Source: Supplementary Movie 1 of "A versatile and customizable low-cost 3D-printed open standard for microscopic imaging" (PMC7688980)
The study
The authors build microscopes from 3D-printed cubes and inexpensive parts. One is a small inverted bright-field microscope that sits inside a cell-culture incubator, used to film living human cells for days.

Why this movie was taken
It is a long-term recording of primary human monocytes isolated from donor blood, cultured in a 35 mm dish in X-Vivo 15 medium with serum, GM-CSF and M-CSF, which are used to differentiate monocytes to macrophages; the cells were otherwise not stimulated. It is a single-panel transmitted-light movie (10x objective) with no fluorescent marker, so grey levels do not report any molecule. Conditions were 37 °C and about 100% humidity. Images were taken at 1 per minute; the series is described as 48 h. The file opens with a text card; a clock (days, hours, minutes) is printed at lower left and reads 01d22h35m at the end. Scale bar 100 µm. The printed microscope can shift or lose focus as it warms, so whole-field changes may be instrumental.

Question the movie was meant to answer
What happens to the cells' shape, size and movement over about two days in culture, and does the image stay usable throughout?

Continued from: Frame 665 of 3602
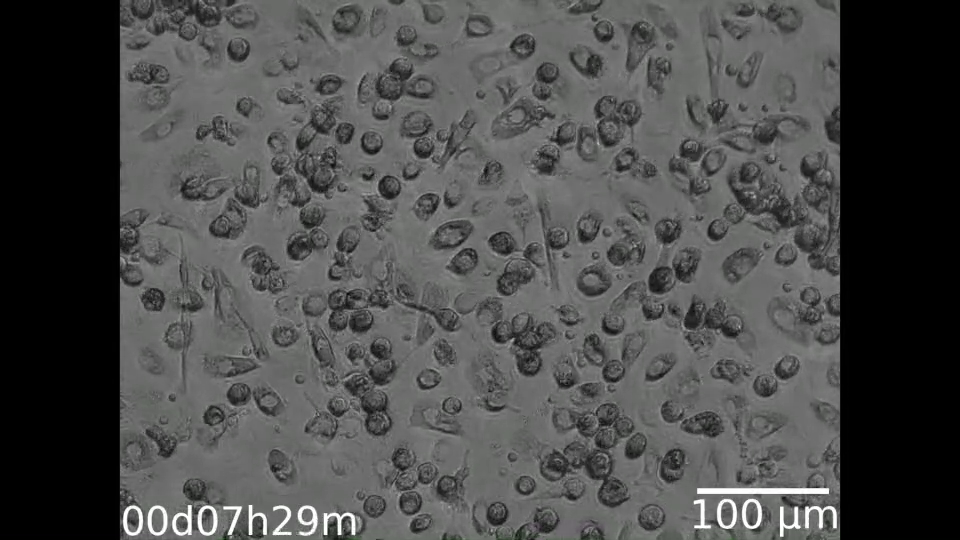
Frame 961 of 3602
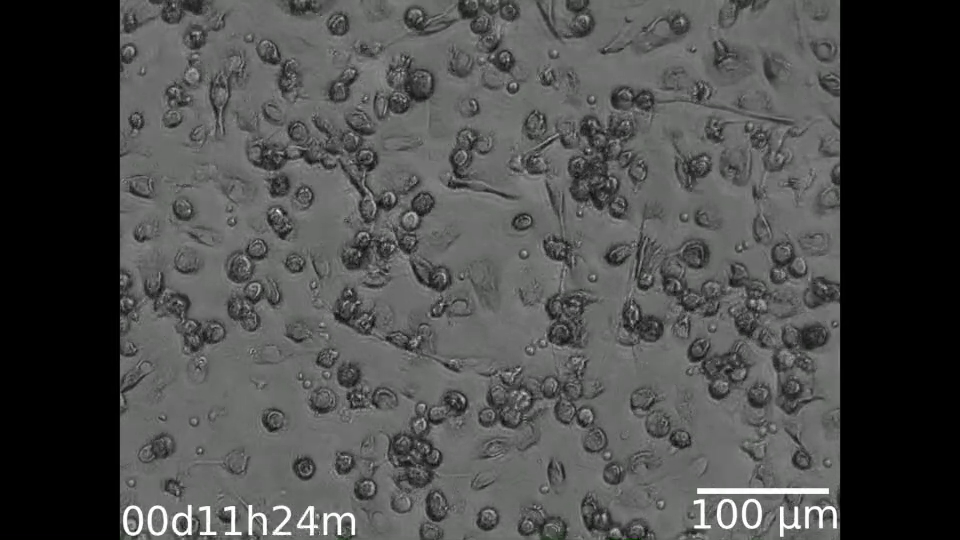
The monocytes still turn over their shapes, but they now occupy the dish less evenly: by 11h24m many round cells sit in clumps or short chains, separated by wider bare patches. Repeated collisions with weak adhesion could produce this, as could cells detaching or leaving the field. The right-hand cluster I described as surviving has opened out by 8h47m, with slender cells in its place. A looser group toward upper right, recognisable from 9h26m, has packed by the end into a knot about 60 µm wide, so particular clusters dissolve while clustering continues.

Several strands now hold for about an hour or more. One of roughly 130 µm at upper left at 10h06m stays stretched until about 11h02m, then shortens from its upper end and is gone by 11h13m. A fan-ended spindle of about 80 µm right of centre persists from 10h06m to 11h24m, and so does a thin strand to its left that carries round cells along it. Firm anchorage at both ends would explain this, and it shows that long holding times do not need a second day in culture.

Several cells end with frilly edges, which could be ruffles or blebs, though sharper focus may exaggerate them. No clear shift to macrophage form is visible.

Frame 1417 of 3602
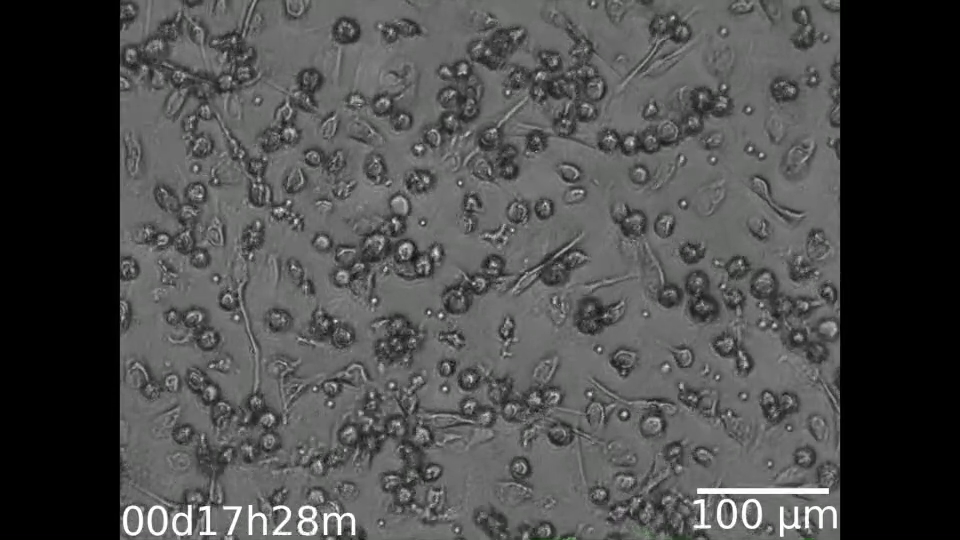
The monocytes keep redistributing, and the patchiness I noted at 11h24m does not deepen: round and slender cells partly refill the bare areas by 17h28m. Crawling is the likely cause, perhaps with cells settling or entering the field; I see no clear division, and monocytes in this kind of culture rarely divide.

Clusters differ in how long they last. The 60 µm knot has largely broken up by 12h26m, whereas a clump at upper left probably persists from 12h26m to 16h26m, then opens into chains along thin strands. More contacts per cell, or firmer anchorage, could hold it longer. Round cells also line up in rows, the latest an arc joined to a fine process, so contact guidance remains plausible.

A fork-ended strand of about 135 µm at 14h29m is gone an hour later. Ragged small bodies near mid-field could be ruffling or dying cells. Typical round cells remain under 20 µm, without clear growth.

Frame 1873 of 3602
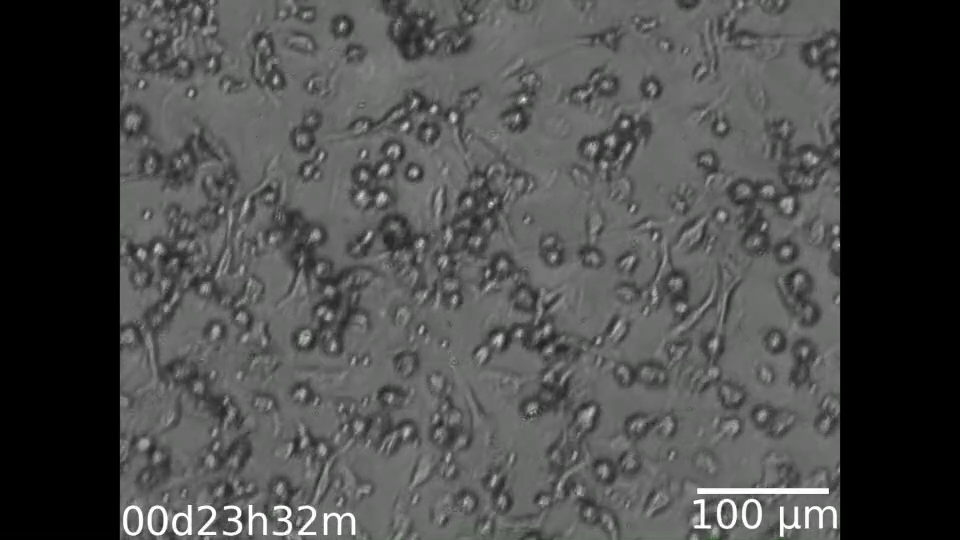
The monocytes can keep some strands under tension for hours. On the left, near the strand of about 80 µm seen at 17h28m, a bundle of thin, nearly parallel processes reaches roughly 140-160 µm by 19h31m-20h33m, and long strands remain at 21h34m before only shorter ones are clear at 23h32m. Something stays stretched along this line throughout, but from about 18h47m processes split, cross and run side by side, so the line probably outlives single cells: new cells stretch along it while older ones shorten. A diagonal spindle near mid-field shows the quicker cycle, lengthening from about 70 to 115 µm by 18h02m-18h30m and gone by 18h58m, probably after retraction.

The arc of round cells is already scattered at 18h30m, while cells gather around the left-hand strands by 21h34m, again allowing contact guidance or crowding. A pale cell also flattens to about 45 µm near there at 20h33m.

Later, the rounder, bright-centred cells coincide with field-wide blur, so they cannot count as genuine rounding. Shapes remain mixed, without clear lasting enlargement.

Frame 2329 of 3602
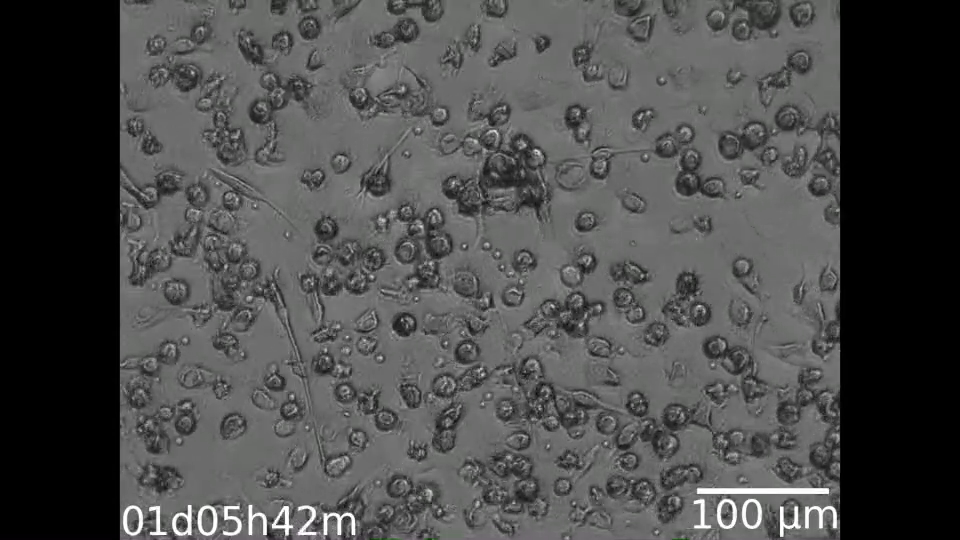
The monocytes keep gripping, stretching and letting go past 29 hours, while one multicellular cluster holds together unusually well. A compact knot near the centre at 1d02h37m can be followed through 1d05h42m, when it is roughly 80 µm wide with thin processes at its margin. Cells anchored to the dish could be retaining others, although cell-cell adhesion or collection around dying material would also fit.

Long strands are plentiful at 1d00h30m, including a line of about 200 µm with cells along it, but look sparse at 1d02h37m-1d03h38m. Between 1d02h26m and 1d02h31m the focus sharpens abruptly and the whole field jumps by roughly 35-40 µm; thin transparent processes can fade near focus, so widespread retraction is uncertain, and the jump is not cell movement. Later changes occur at similar focus: a strand of about 100 µm beside the knot at 1d04h40m is gone an hour later, while one of about 150 µm now stretches on the left, consistent with renewed traction.

Sharper focus also exposes textured interiors and frilly edges, which therefore cannot be counted as new granularity or ruffling. Most round cells remain near 15-20 µm, without clear enlargement.

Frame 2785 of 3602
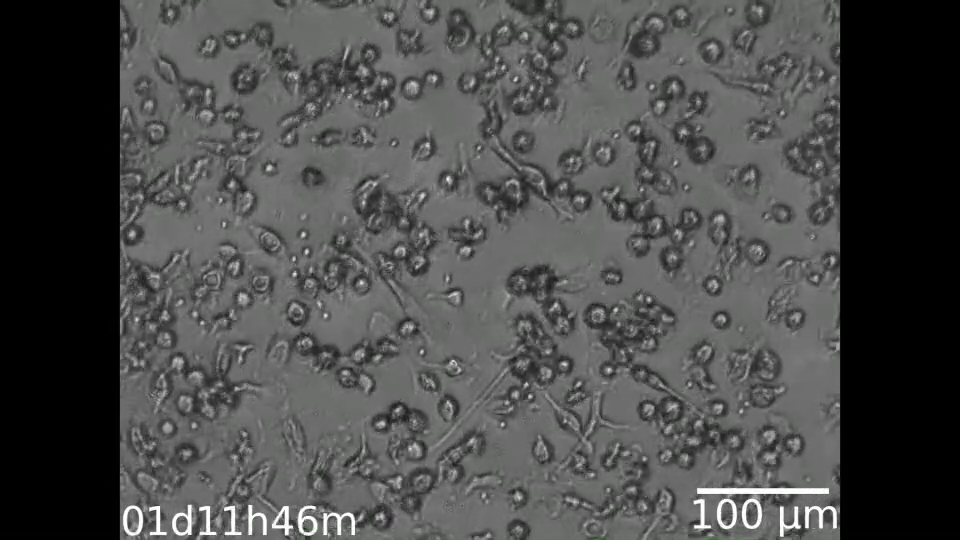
The monocytes keep swapping anchors and partners, and even their most durable cluster proves only partly stable. The central knot I thought held unusually well loosens by 1d06h38m. A smaller dark core, some of it angular and with a thin process, probably stays at its site to 1d11h46m, which suggests a few firmly attached cells amid looser ones. A spindle beside it is present from 1d09h42m to the end, so its grip may last about two hours.

Other long strands remain transient. The 150 µm one on the left is gone by 1d06h38m. Another at upper left spans roughly 115 µm at 1d09h42m and 170 µm at 1d10h44m, then disappears, consistent with traction followed by release. A fine, bare filament of about 80 µm near the centre lasts at least an hour, possibly a trailing retraction fibre.

By the end, parallel processes and a forked cell extend from a clump in the lower centre. Typical round cells show no clear enlargement, so maturation remains unproven.

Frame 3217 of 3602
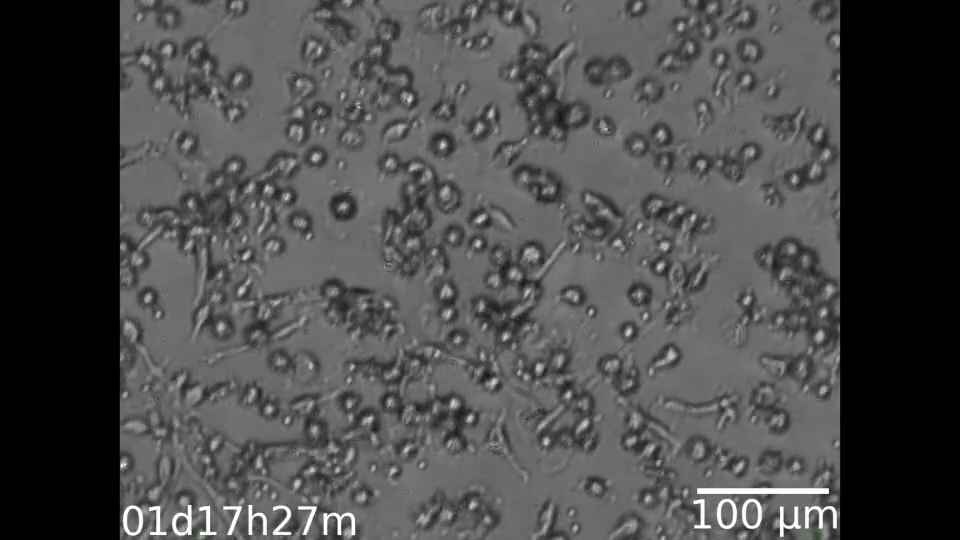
The monocytes keep dismantling old anchorage and rebuilding it elsewhere, and their stretched cells become concentrated in one part of the dish. The central spindle, roughly 90 µm long, is still present at 1d12h42m, so its grip lasts about three hours. By 1d13h38m most of it is gone, and the compact clump below it has given way to a bare patch about 90 µm wide. Cells partly refill that patch by 1d14h39m, which fits crawling and weak contacts.

Toward the lower left, long processes are visible at every view from 1d14h39m, and by 1d17h27m several branch or cross there. Long-lived adhesions or successive cells stretching along the same paths could maintain them; hourly views cannot separate these. Another strand, near 80 µm, appears above the centre at 1d14h39m and is absent an hour later.

The slight blur at 1d17h27m exaggerates bright centres and may make thin processes easier to see, so neither rounding nor wider elongation is established. Round cells remain near 15-20 µm, without clear enlargement.

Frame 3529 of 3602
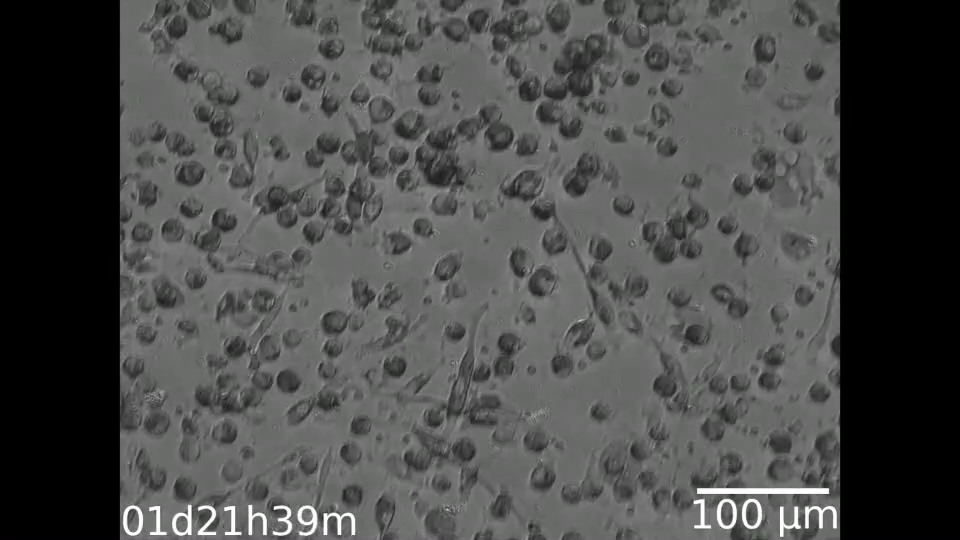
The monocytes hold some anchors for hours while still stretching, which favours firm adhesion over the successive replacement I left open. One central strand keeps its upper end nearly fixed from 1d18h51m to 1d21h00m as it lengthens from roughly 70 to 120 µm, slow enough for gradual protrusion or crawling against held adhesions. A strand toward the right edge lengthens from about 90 to 170 µm meanwhile, perhaps with more than one cell along it. Surrounding clumps loosen and re-form, so cell-cell contacts still turn over faster than these anchors.

By 1d21h39m, the three main strands reappear together about 100 µm away, with an abrupt focus change, so the field probably shifted. The darker round cells therefore show neither mass rounding nor death, and their crisper outlines, mostly 15-23 µm, do not prove growth. A pale, flattened cell beside vacuole-like bodies probably matches one seen two hours earlier, suggesting lasting spreading, but maturation remains unproven.

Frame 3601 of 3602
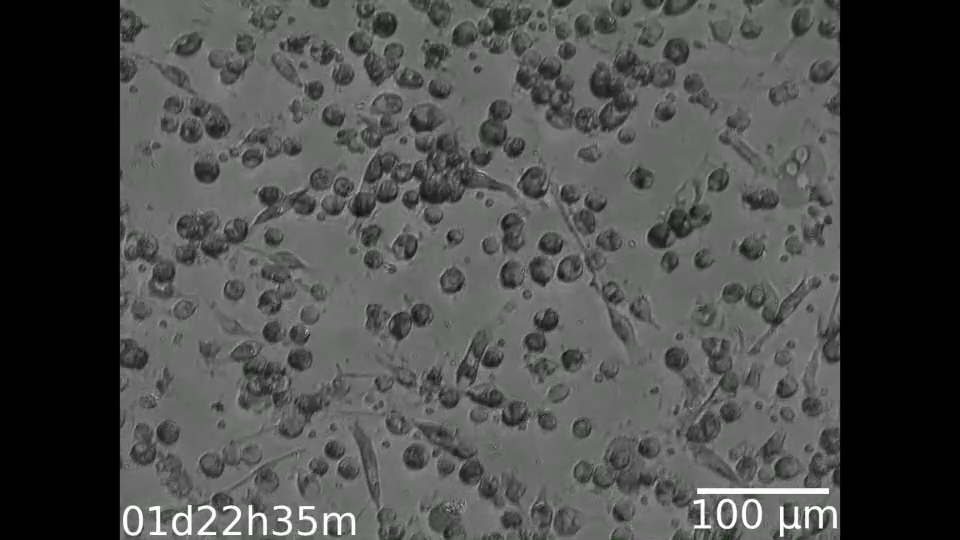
The monocytes end the recording as they began it, mixed in shape and still trading anchors, but a few now hold firm. The long diagonal strand right of centre keeps its upper end nearly fixed for all 56 minutes while its lower body shifts by only 10-20 µm, supporting durable adhesion there. Allowing for the jump of the field, it lies where the central strand first clear near 1d18h51m should be, so this grip has probably lasted almost four hours. The lower-central spindle instead shrinks from about 90 to 50 µm, mostly between 22h18m and 22h30m, probably after its lower anchor failed. From the central clump a tapered process emerges by 21h56m and reaches about 50 µm by 22h18m, fitting protrusion. Clustering stays reversible: the upper-right clump packs tightly, then loosens.

The pale cell near the right edge stays flattened at roughly 45 µm throughout, so its spreading is lasting. Its vacuole-like bodies now appear to lie within its outline, possibly macropinosomes or engulfed material. That is macrophage-like but a single case; most round cells remain near 15-20 µm. Two days thus show sustained motility and usable images, but differentiation across the population is unproven without markers.

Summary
Adhesion, actin-driven protrusion and contraction shape these monocytes; M-CSF and GM-CSF are known to support survival and macrophage differentiation. Already attached at 00h01m, spindles lay among rounder cells, so the recording missed first attachment. Over the first hours individual cells stretched, crawled and let go on their own schedules. A central spindle over 100 µm long held both ends until about 2h04m, then pulled one in by 2h21m, probably by adhesion failure under actomyosin tension. A lower-right cell advanced at nearly 1 µm per minute by 4h52m while its tail stayed anchored; another strand reached about 150 µm at 6h33m, then lost one end and shortened away by about 7h01m. A thin, fan-shaped cell stayed flat for nearly an hour before narrowing into a spindle, so spreading was reversible too. Clusters formed and broke throughout, suggesting weak contacts, and looked patchiest near 11h24m. Several strands held for about an hour or more, some for three hours, and one that lengthened from 1d18h51m probably lasted to the end. At 1d22h35m shapes were still mixed, with round cells mostly 15-20 µm and one flattened, vacuolated cell near the right edge.

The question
The movie answers this partly. Movement is clearest: cells crawl, stretch, retract and regroup from the first hours (frames 105-665) to the end (3529-3601). Shape changes repeatedly in individual cells, but I saw no established population-wide shift; round, oval and spindle forms coexist in frames 281, 473 and 3601. Size shows no clear lasting increase: clearly outlined round cells have a median diameter near 15 µm in the first hours, on the second day and at the end, although flat and elongated cells were not measured. The images stay usable for shape and clustering, with limits: blur makes centres bright at 23h32m (frame 1873), and focus and field change abruptly twice, by roughly 35-40 µm near 1d02h30m (before frame 2094) and about 90 µm near 1d21h39m (before frame 3529), so cells must be matched across each jump. Macrophage differentiation, named on the title card (frame 9), is not shown without markers. In the same study's seven-day recording (Supplementary Movie 2), many cells are broad, flat and granular by days three to five, so two days was probably too short.

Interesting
First, strand lifetimes range from about 20 minutes to probably almost four hours. Long holds are not confined to the end: two strands last from 10h06m to 11h24m or longer, so I see no clear trend towards firmer grip. The difference may lie in how strongly each end is anchored, perhaps through adhesions or podosomes. Tracking every strand at one-minute steps, with paxillin and vinculin imaging and myosin inhibition, would test it.

Second, round cells repeatedly line up along strands, as at 3h50m, 10h06m-11h24m and 16h26m-17h28m, and still lie beside the long diagonal strand at the end. Contact guidance or weak adhesion could do this, as could crowding. The alignment is fairly clear, its cause uncertain. Comparison with randomised positions, then integrin-blocking antibodies, could separate these.

Third, the flattened cell near the right edge stays about 45 µm wide for the last 56 minutes with vacuole-like bodies apparently inside it. It may be an early macrophage taking up fluid or debris, or a stressed, vacuolated cell. Confidence is low, from one case. Fluorescent dextran, a death dye and CD14, CD68 and CD206 staining would help.

